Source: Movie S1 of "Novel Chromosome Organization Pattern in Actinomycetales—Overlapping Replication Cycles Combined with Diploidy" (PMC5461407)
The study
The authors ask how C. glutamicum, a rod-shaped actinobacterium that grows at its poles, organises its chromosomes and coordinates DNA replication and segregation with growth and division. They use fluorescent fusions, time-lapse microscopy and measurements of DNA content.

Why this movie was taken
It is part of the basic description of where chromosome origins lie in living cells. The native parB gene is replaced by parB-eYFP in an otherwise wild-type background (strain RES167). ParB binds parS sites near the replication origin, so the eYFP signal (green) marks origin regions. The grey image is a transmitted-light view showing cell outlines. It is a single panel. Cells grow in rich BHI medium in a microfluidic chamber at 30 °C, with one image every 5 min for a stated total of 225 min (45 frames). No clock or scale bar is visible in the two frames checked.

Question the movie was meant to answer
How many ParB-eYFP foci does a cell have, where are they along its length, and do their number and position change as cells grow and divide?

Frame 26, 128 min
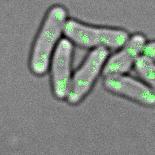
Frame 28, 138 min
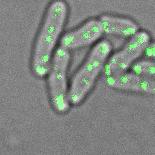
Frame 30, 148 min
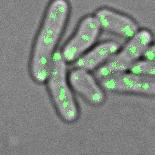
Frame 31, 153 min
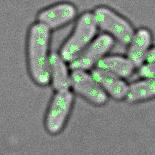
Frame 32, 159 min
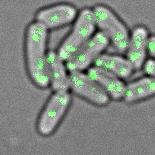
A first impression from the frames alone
When an inner ParB pair occupies midcell, the septum forms to one side and the whole pair goes to one daughter. In most divisions the inner clusters flank the septum. In these two cells a closely spaced pair lies near geometric midcell just before division, and the split falls beside it, leaving daughters of unequal length and unequal cluster number. Late or incomplete separation of one origin pair could shift septum placement, through exclusion of septation over the chromosome or because origin position guides the division machinery. The reverse is also possible: an already off-centre septum could confine the pair to one side. Septa are not visible before snapping, so the order is unknown.

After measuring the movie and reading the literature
One uneven division beside a central origin pair
In one of eleven measured divisions a bacterium split clearly off-centre beside a central pair of chromosome-origin spots; the second example given split almost evenly, and whether spots steer the split cannot be settled from this movie.

The test that would decide this, watching septum and origins together, cannot be run: no septum is marked here, and none could be dated in either named cell. Cause is therefore untested.

Corynebacterium glutamicum divides near its middle without Min or known nucleoid-occlusion proteins. The first reader proposed that an inner ParB (origin) pair at midcell goes with a septum to one side, the whole pair entering one daughter.

One of the two named cells fits. The upper-left cell (frames 30 to 31) had inner clusters at 0.51 and 0.60 and split at 0.63, into daughters of 59.8 and 35.5 pixels, with the pair in the longer one. The split repeats on re-measurement. The other cell had its pair at 0.58-0.64 and split at 0.48, into nearly equal daughters. Its pair did go to one side, but off-centre placement is not there.

Across eleven measured divisions, ten split at 0.47-0.55. Three had a close inner pair; all three pairs went whole to one daughter, yet only one split was clearly off-centre. The mean position of inner clusters did not predict the split (rho -0.22, p 0.51).

A later test went the other way. The cluster nearest midcell tended to lie on the opposite side of midcell from the septum: 8 of 11 divisions, none on the same side, rho -0.685, p 0.020. It survives a null in which septa must avoid clusters (1-4%), but was chosen after seeing the data and drops to a median rho of -0.43 with realistic position error. It also cannot tell whether origins move the septum or an early septum arranges origins. The upper-left cell itself fits poorly: its septum fell beyond the pair, although a wider gap reaching midcell lay on the other side.

The other movie shows replisomes, so it cannot test the pair. It does show two divisions at 0.64-0.66, one with its septum visible before separation. Off-centre division thus occurs without the ParB fusion.

Off-centre division is known. The source paper says septa are often not precisely at midcell, and earlier work put wild-type septa between one third and two thirds of length and proposed that chromosome segregation influences the site. Neither, in what I read, plots septum offset against origin position cell by cell; that weak relation is all that is left as new.

The likeliest account (about 65%, inferred) is ordinary loose septum placement. Many divisions with FtsZ and ParB imaged together would settle the rest.

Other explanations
(1) Origin or nucleoid position shifts the septum. About 20%. For: the nearest-cluster relation (8 of 11, rho -0.685); parA and parB mutants place septa more variably and the authors propose a nucleoid influence. Against: no relation with mean inner-cluster position (rho -0.22), a test with 51-96% power for slopes 0.25-0.5 at noise 0.025 but only 21-61% at noise 0.045; the relation weakens under realistic position error; two of three close pairs had near-central splits; the par mutants constrict over DNA.
(2) An off-centre septum forms first and confines or displaces origins. About 15%. It would give the same nearest-cluster relation. For: in movie 2 an off-centre septum is visible in frames 7-8, before separation in frame 9. Against: no septum could be dated in the upper-left cell, so order is unknown.
(3) Unequal polar growth after a central septum. A mechanism within the best explanation rather than a separate share. By-eye pole tracing: old-pole daughter longer in 7 of 11, shorter in 2, tied in 2, p 0.18, mean 0.516. Not shown; many differences are within error.
(4) Display artefact: affects pair counts, not the 0.63 split, which repeats.

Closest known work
Nearest: PMC3566199 (opened). Same: wild-type septa off-centre between 1/3 and 2/3, and chromosome segregation proposed to influence the site. Left as new: only the per-cell relation of ParB clusters to septum offset in dividing wild-type cells, which I did not find plotted there.
PMC8594916 (opened): variable septum position, unequal daughters; birth/division length ratio 0.57, in line with daughter sums here. No origins in the passages read.
PMC3989709 (opened): review; acentric Z-ring versus unequal polar growth as rival causes in mycobacteria.
PMC11898615 (opened): FtsK at the septum in the last quarter of the cycle; no origin-offset test in the passages read.
PMC7083940, PMC7118173: not opened, search openings only.

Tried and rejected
Dating the septum from axis profiles in both cells: failed, width traces spoiled by neighbours.
Mean inner-cluster position against split: null; power simulated.
Widest-gap rule: septum in the widest gap in 2 of 11, rejected.
Gap midpoint against split: rho 0.86, not used because the gap is chosen from the septum itself; septa were nearer to 0.5 (mean 0.032) than to their gap midpoint (0.046), which also speaks against gap-centring.
Withdrawn: my first claim that the bottom-left cell (frame 40-41) splits a close midcell pair. The axial profile shows one peak at 0.44-0.48 in frame 40; two peaks at about 0.44 and 0.64 appear in frame 39. It is not a clean counterexample.
Old-pole daughter longer: 7 of 11, p 0.18, not shown.
A check was a failed script. Frame 7-8 divisions (different focus), cropped and crowded divisions were not measured.

